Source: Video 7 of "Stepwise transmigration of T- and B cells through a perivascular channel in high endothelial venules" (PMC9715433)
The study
The authors film lymphocytes leaving the blood through high endothelial venules (HEVs) in the popliteal lymph node of living, anaesthetised mice. The HEV wall has endothelial cells (ECs) and an outer sheath of fibroblastic reticular cells (FRCs).

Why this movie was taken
Other experiments used transferred T or B cells, which might compete with the animal's own cells. Here a Kaede transgenic mouse is used, in which all cells carry a photoconvertible protein. A 405 nm laser turned all cells in the field from green to red, so cells arriving later are green. Red (shown magenta): photoconverted ECs. Green: non-photoconverted lymph node-homing cells, type not distinguished. Blue: ER-TR7 antibody, marking the FRC sheath. Confocal, 6 µm-thick maximum projection; stacks generally 1 min apart. Scale bar 10 µm. The movie opens with an overview and a key to arrowheads (EC layer) and arrows (FRC layer) marking sites the authors chose; a later section has the overview at left and a boxed region enlarged at right, with a clock and lumen and parenchyma labelled. The clock may restart between sections.

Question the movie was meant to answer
Where along the HEV do the animal's own homing cells cross the EC layer and the FRC layer, and how are the crossing sites distributed?

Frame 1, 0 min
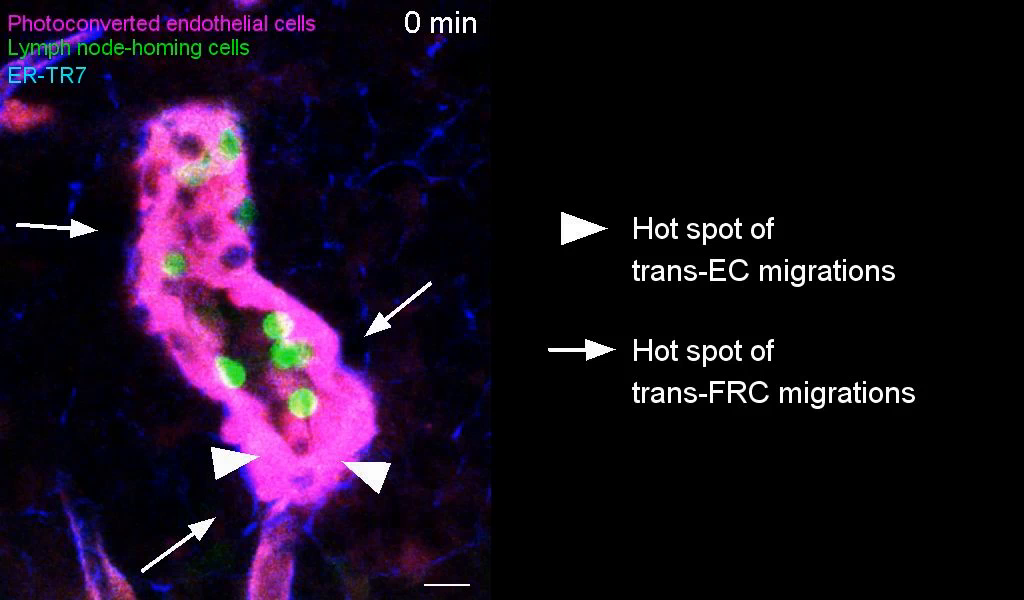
This high endothelial venule (HEV) is a gateway from blood into the lymph node. Plump endothelial cells (ECs) form its thick wall, and ER-TR7 outlines a thin fibroblastic reticular cell (FRC) sheath continuous with the finer reticular network in the parenchyma. From other work, lymphocytes roll on L-selectin ligands, are activated by chemokines such as CCL21, arrest through integrins and squeeze through the endothelium. They may then linger beneath or among ECs before passing the sheath. The movie tests whether the animal's own cells cross these two barriers anywhere or at preferred sites, and whether the EC and FRC sites coincide.

At time zero, homing is already under way but has barely reached the tissue. Several non-photoconverted cells, so recent arrivals, sit in the lumen or against its wall, while others overlap the EC layer upstream or downstream of the open lumen, one at its outer edge. Almost none is evident in the parenchyma. Lymphocyte-sized dark spaces in the endothelium may hold dim cells or be EC nuclei; one frame cannot say. The authors' marks put two EC sites near the tapered end and three FRC sites spread along the sheath, but no crossing is yet visible to support them.

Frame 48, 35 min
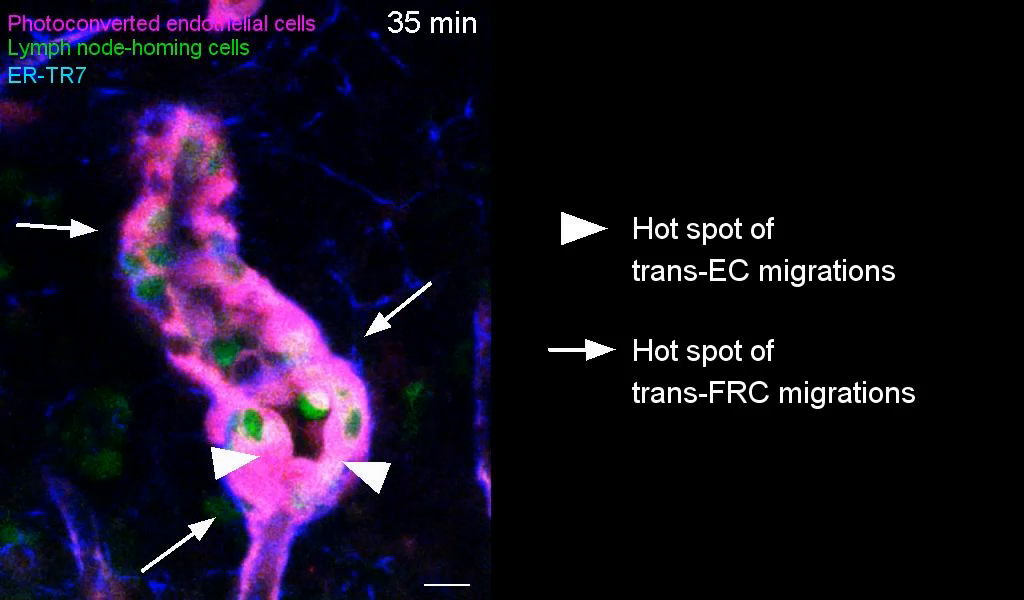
Homing cells have moved from the lumen into the vessel wall, and some have gone on into the tissue, so the HEV is passing cells across both barriers. Non-photoconverted cells repeatedly gather in the tapered end beside the marked EC sites, from about 2 min and again through 29 min, with pale overlapping signal reaching into the wall there at 2, 4, 5 and 8 min. This fits repeated entry, though a 6 µm projection cannot prove each crossing.

Exit begins early and is clearest at the FRC site on the flank just above this end: a cell lies outside the sheath by 3 to 4 min, others at 12 to 16 and 18 to 20 min, and one bulges out at 23 min. The other marked sites are used too. On the opposite flank a cell lies against the sheath's outer face at 22 min and is clear of it a minute later; beside the tapered tip one extends through the edge at about 28 min and others lie just outside until 35. Reuse suggests local permissive gaps, perhaps widened by earlier cells, but chance clustering remains possible.

By 35 min, several cells lie deep in the wall, some enclosed by EC signal and others along the sheath of the opposite flank. They probably pause between the barriers, as in the HEV pockets described elsewhere (PMC6581778). Scattered homing cells now occupy the parenchyma, though some may come from other vessels or depths.

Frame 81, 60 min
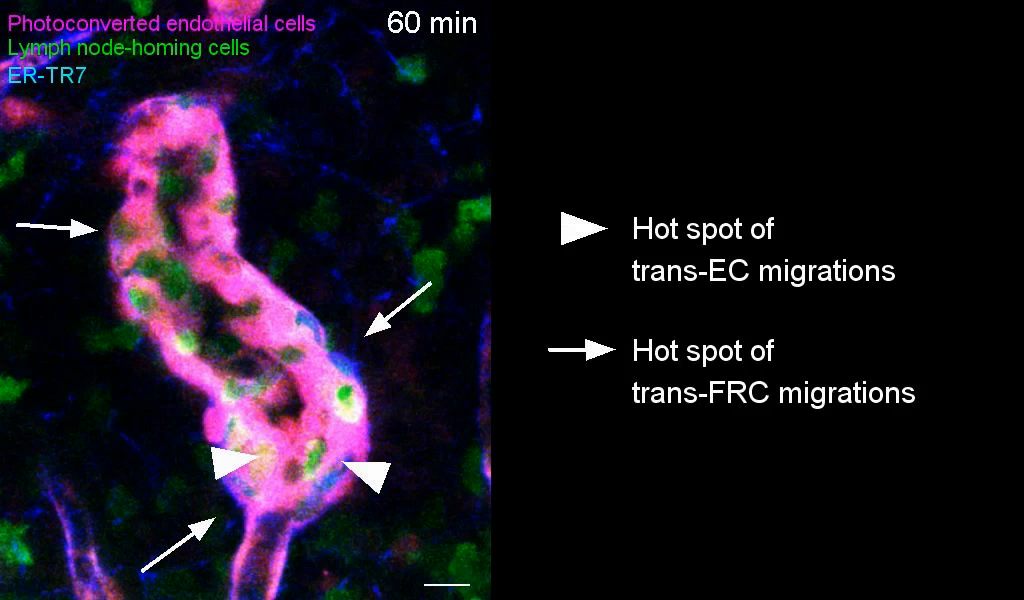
The HEV is now working as a steady conveyor: new cells keep arriving in its lumen, the wall stays loaded, and the surrounding parenchyma fills, with the area of homing-cell signal there several times larger at 60 min than at 35. Homing cells collect again beside the marked EC sites at 39, 43 and 48 min, then as a larger cluster at 55 min. By 60 min cells appear embedded in the endothelium there, one of them ringed by EC signal on the flank. This repetition strengthens the case for preferred entry there, perhaps because local adhesion, chemokine display or loosened EC junctions favour it. Cells also line the lumen further along, so arrival alone does not define the sites.

The FRC site on the flank above the tapered end is used again: a cell stretches out from it at 42 min and has left the sheath a minute later, and another lies just outside at 58 min and is further into the tissue by 59. At 60 min ER-TR7 curves around cells beneath the sheath beside this site, probably sheath displaced by cells waiting to leave. At the opposite-flank site, cells sit just inside the sheath from 54 to 58 min, but their passage is not resolved. Many more homing cells occupy the parenchyma, and most cannot be assigned individually to this HEV.

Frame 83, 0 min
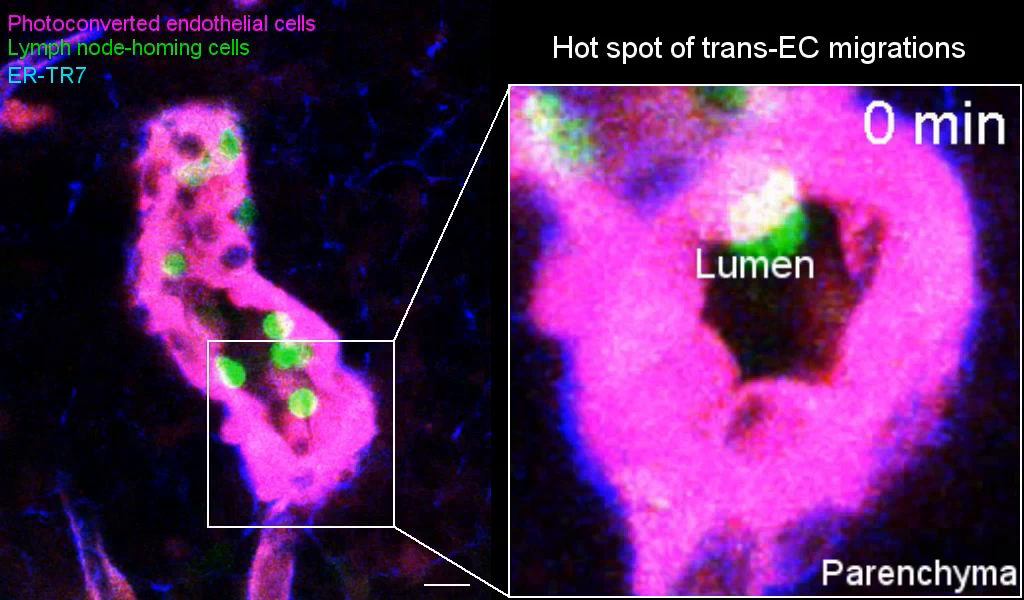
The film returns to the start of homing, so the emptier wall and parenchyma are a replay, not a reversal. In the tapered end, now enlarged around an EC site, the endothelium is a thick, almost continuous cushion around a small lumen, with ER-TR7 along its outer edge. Its baseline is useful: few homing cells are in the wall here, so later accumulation would have to come from new entry.

One or two homing cells lie at the luminal edge, with non-photoconverted signal facing the lumen and the rest overlapping EC signal. This fits arrest on the endothelium, or the first stage of squeezing in, probably through integrin adhesion and chemokine guidance. A cell lying over or under an EC in the projection would look alike, so crossing is not shown. The small dim hollow beneath the lumen could be an EC nucleus or a gap. The enlarged lumen does not match the overview exactly, so the two views may differ in depth.

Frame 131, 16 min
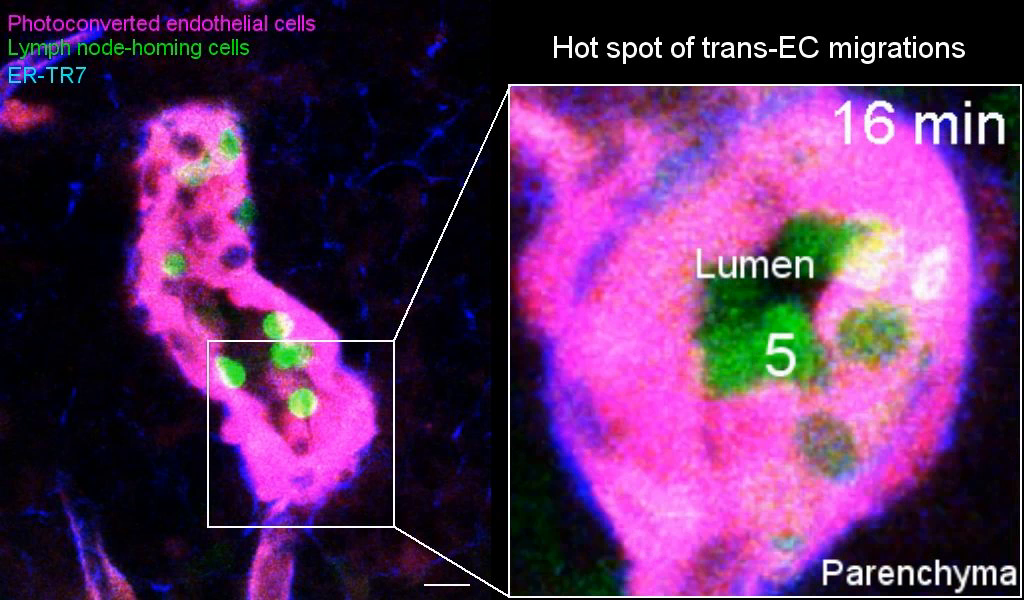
Homing cells are now entering the endothelium one after another at the same corner of the lumen, which is the strongest evidence so far for a preferred EC crossing site. Cell 1 touches the edge there at 1 min, is stretched into the wall at 2 and rounded inside it by 4; cell 2 is luminal at 5 and lies beneath the corner at 6 min. Cell 3 is still luminal at 6 min, in the wall by 8 and deeper at 9; cell 4 is luminal at 11 and embedded at 12. By 16 min cell 5 waits in the lumen, while two dimmer cells sit enclosed by EC signal. Crossing thus takes only minutes, though the authors' numbering supplies identities that minute-spaced stacks cannot fully prove.

Successive cells probably exploit a locally loosened EC junction or concentrated adhesion and chemokine cues; in mouse HEVs about nine in ten naive lymphocytes cross between ECs (PMC6581778). Entry is not confined to this corner. At the facing corner, near the other marked EC site, several cells press into the wall at 5 to 8 min, and farther along the first corner's flank an unnumbered cell straddles the luminal edge from 12 to 16 min. The numbered cells are not seen passing the FRC sheath, so sub- or intra-endothelial pausing remains likely.

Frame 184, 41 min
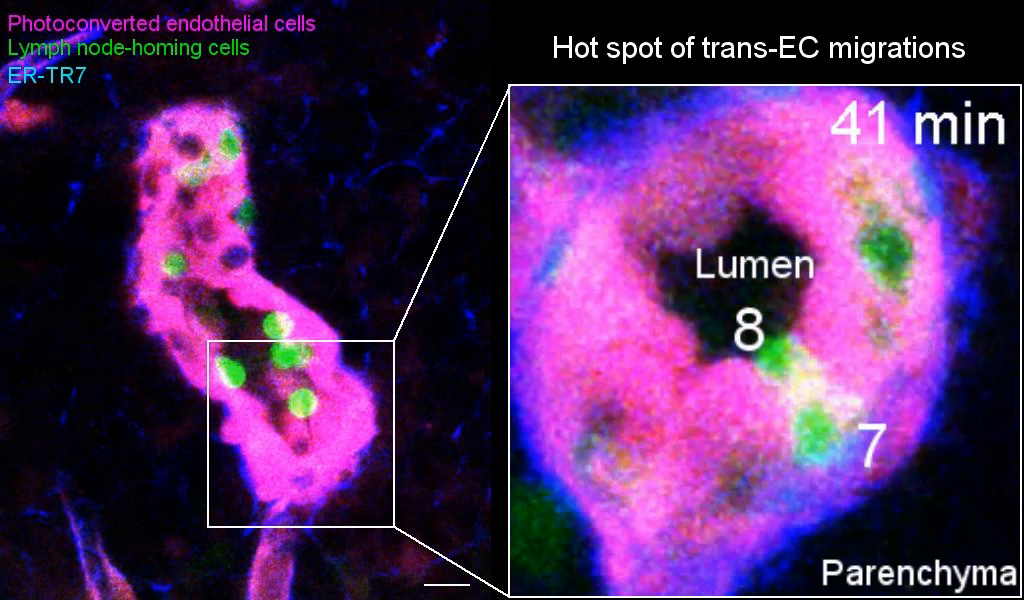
The same endothelial corner keeps admitting homing cells, now up to number 8, so the preferred entry site persists for about 40 min. Cell 5 goes from lumen to a narrow profile in the wall between 16 and 18 min. Cell 6 reaches the edge at 21 min, becomes one continuous hourglass body across it at 23 to 25 and is embedded by 26. This is the shape of a cell squeezing through a narrow pore, as seen in HEVs elsewhere (PMC6581778). Numbering then stops until 37 min, but the corner is not deserted: an unnumbered cell presses against it from 27 to 30 min. By 39 min cell 7 is entering with cell 8 just behind in the lumen. By 41 min cell 7 lies deep and cell 8 is at the edge, joined to it by a strip of overlapping homing-cell and EC signal. This suggests a shared path, probably a junction kept loose by the leading cell or a lasting local cue, though one stretched cell could look similar.

Other entries continue. The unnumbered cell farther along this flank is two-lobed across the edge at 17 min, with signal inside the wall by 18, and at the facing corner a cell moves from luminal edge into wall at 32 to 33 min. Entry is therefore biased at most, not exclusive. Cells enclosed in the outer wall at 23 and 26 min support pausing there; no numbered cell visibly crosses the FRC sheath.

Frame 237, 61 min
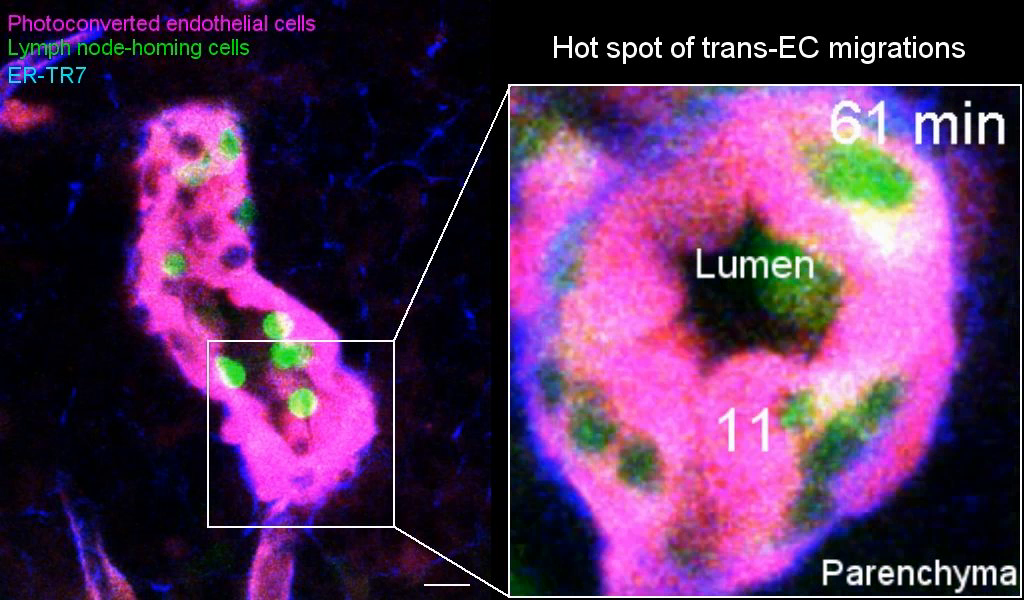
The endothelial corner admits three or four more homing cells, so this preferred entry site lasts about an hour. Cell 8 goes from the luminal edge to deep in the wall between 41 and 43 min, and cell 9 does so between 45 and 47. At 55 min cell 10 spans the edge as one continuous body with a narrow waist, which favours a single cell squeezing through a pore over two in file. Not every contact ends in entry: an unnumbered cell at the corner sends a thin process into the wall at 49 min, the process is shorter at 50, and the corner is empty at 51. It may have probed the junction and withdrawn, or left this depth.

Cell 11 touches another luminal edge at 55 min, lies part-way along the wall at 58, reaches the corner by 59 and is embedded by 61. If the numbering is right, it probably crawled along the endothelium to a permissive site. However, another cell is in the wall beside the first contact at 58 to 59 min, so local entry and a new arrival could look similar.

Beneath the corner, an elongated homing cell lies along the inner face of the ER-TR7 sheath from 43 to 50 min, and another from 59 to 61; others line the opposite flank. They probably spread or wait between the barriers; no numbered cell visibly crosses the sheath.

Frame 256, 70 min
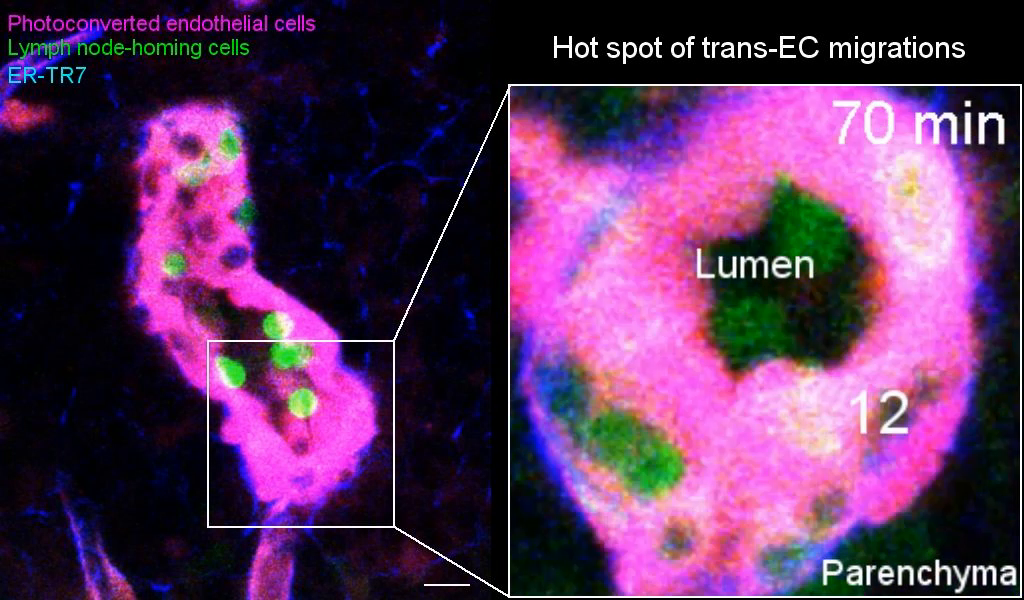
The endothelial corner is still admitting homing cells at 70 min, bringing the authors' count to 12, about one every 6 min on average though arrivals are uneven. Cell 11 passes from just inside the wall at 61 min to lie, by the authors' label, beside an elongated profile along the inner face of the sheath at 62 to 63. An elongated cell already occupied that place before cell 11 was inside, so the two cannot be told apart. The position is still telling: cells that have crossed the endothelium here accumulate along the sheath rather than passing straight out.

Cell 12 is spread along the luminal edge at 68 min and rounded at the corner by 69, consistent with crawling to the site. By 70 a cell-sized patch of overlapping homing-cell and EC signal lies beneath the corner. It is probably cell 12 squeezing in, but a smaller patch was there at 69 and the lumen's changing outline suggests some depth shift, so this entry is less secure than earlier ones.

Two other cells remain in the lumen, and a large one occupies the opposite flank, so supply and wall loading continue. No numbered cell visibly exits the FRC sheath, leaving the corner as evidence for an EC site only.

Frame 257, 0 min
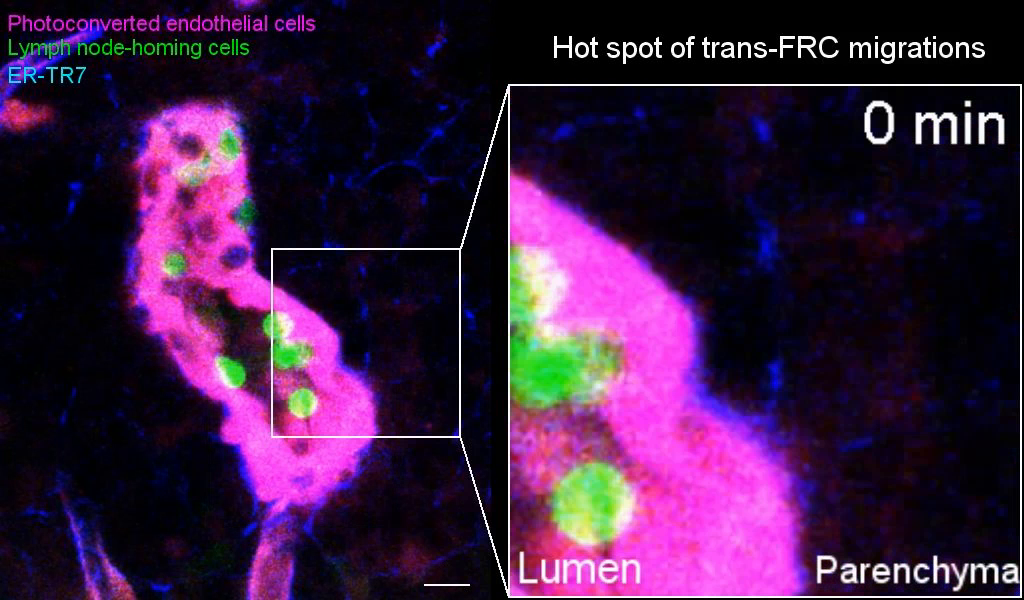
The film returns to the start of homing, now at the FRC exit site on the flank just above the tapered end, so the change from 70 min is a replay and not cells leaving. At this baseline the outer barrier is still unchallenged. Two or three homing cells crowd the luminal side of the endothelium, one overlapping EC signal as if arresting or starting to enter, and another lies lower in or over the lumen. The outer part of the EC wall and the neighbouring parenchyma hold no evident homing cells, so any that later appear beyond the sheath here will be recent arrivals.

ER-TR7 follows the wall's outer edge, looking faint along the upper bulge and stronger at the indentation, where reticular strands run close by. Dim sheath signal need not mean a gap. These strands might guide cells away after exit, since lymphocytes elsewhere migrate along the reticular network (PMC2933709). The "hot spot" title is the authors' conclusion; no trans-FRC crossing is visible yet.

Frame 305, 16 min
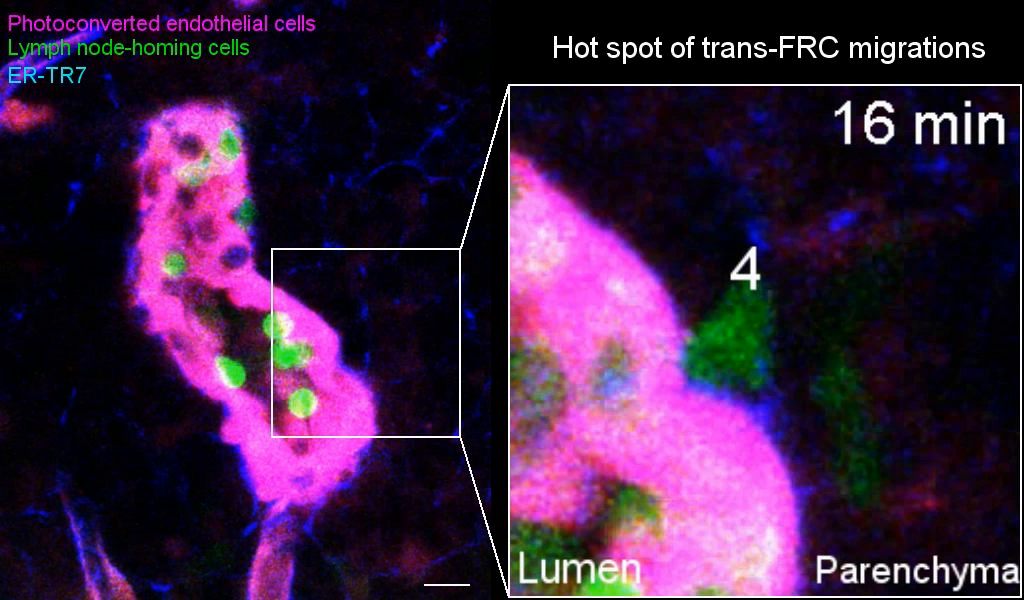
Homing cells are now leaving through one spot in the FRC sheath, the indentation of the flank, giving the movie's best evidence so far for a preferred FRC exit. They first collect just above it in a pocket between endothelium and sheath, where ER-TR7 bulges outward over them. By the authors' numbers cell 1 lies in this pocket at 2 min and outside at 3; cell 2 is under the bulge at 10, a small tip at the indentation at 11 and outside at 12, when cell 3 is only a protrusion. By 13 min cell 3 is a long body in the parenchyma, its rear still at the sheath, and a minute later it is about 10 µm further on. Cell 4 is under the bulge at 14, has a rounded front on a thin tail at 15 and is a broad body against the sheath at 16, as if its bulk followed through a narrow pore.

Exit thus comes in bursts, with none between 5 and 10 min, and each crossing takes a minute or two. The pore is probably a gap that earlier cells keep open or FRCs leave permissive. The bulging sheath suggests that waiting cells push it outward, as in HEV pockets holding several cells before exit elsewhere (PMC6581778). Cells enclosed in the endothelium from 7 min could refill the pocket, but none is securely traced through both layers.

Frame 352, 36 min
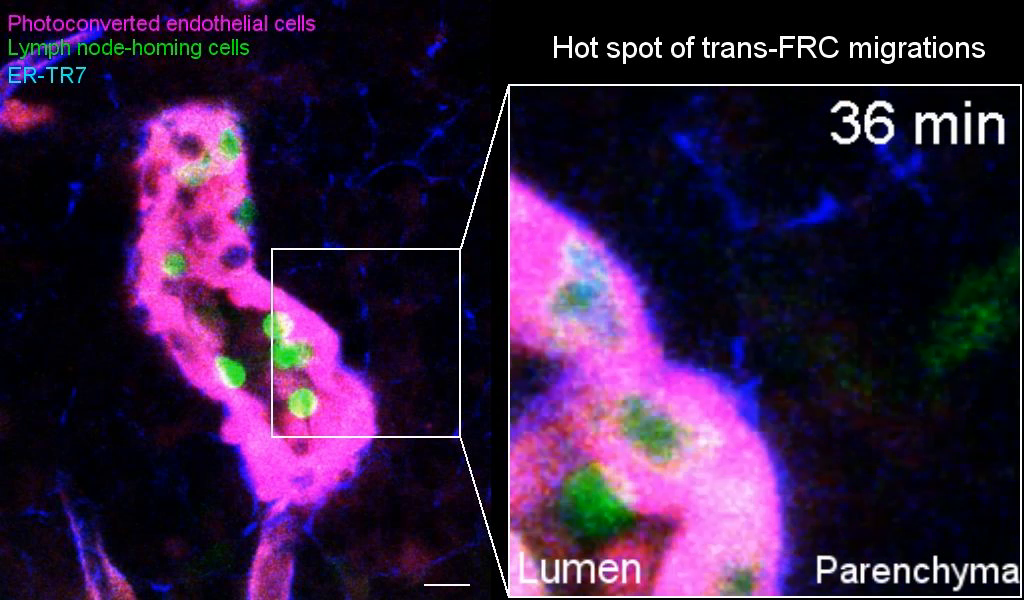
The FRC sheath keeps releasing homing cells through the same indentation. The authors' count rises from four to seven by 26 min, about one every 4 min, and then exit pauses. Cell 5 is a small protrusion at 18 min and extends from this spot into the parenchyma at 19. Cell 6 is rounded against it at 23 min, and a minute later it is a thin process with its bright end still at the sheath, probably a rear held in a narrow pore. Cell 7 is outside against the sheath at 25 min, spread beside a short ER-TR7 strand that could offer footing at 26, and gone from the exit by 27.

From 28 to 36 min no clear cell occupies the exit, although homing cells lie in the pocket just above it at 28 and 33 to 36 min and others remain in the lumen. The lull is therefore not simply an empty vessel or an empty pocket. Those cells may not yet be positioned to leave, or the pore may have narrowed. In the neighbouring bulge below, cells lie close under the sheath at 23 and 30 min, yet none visibly emerges there. This suggests that reaching the sheath is not enough and that a permissive site is needed, though exits outside this depth would be missed.

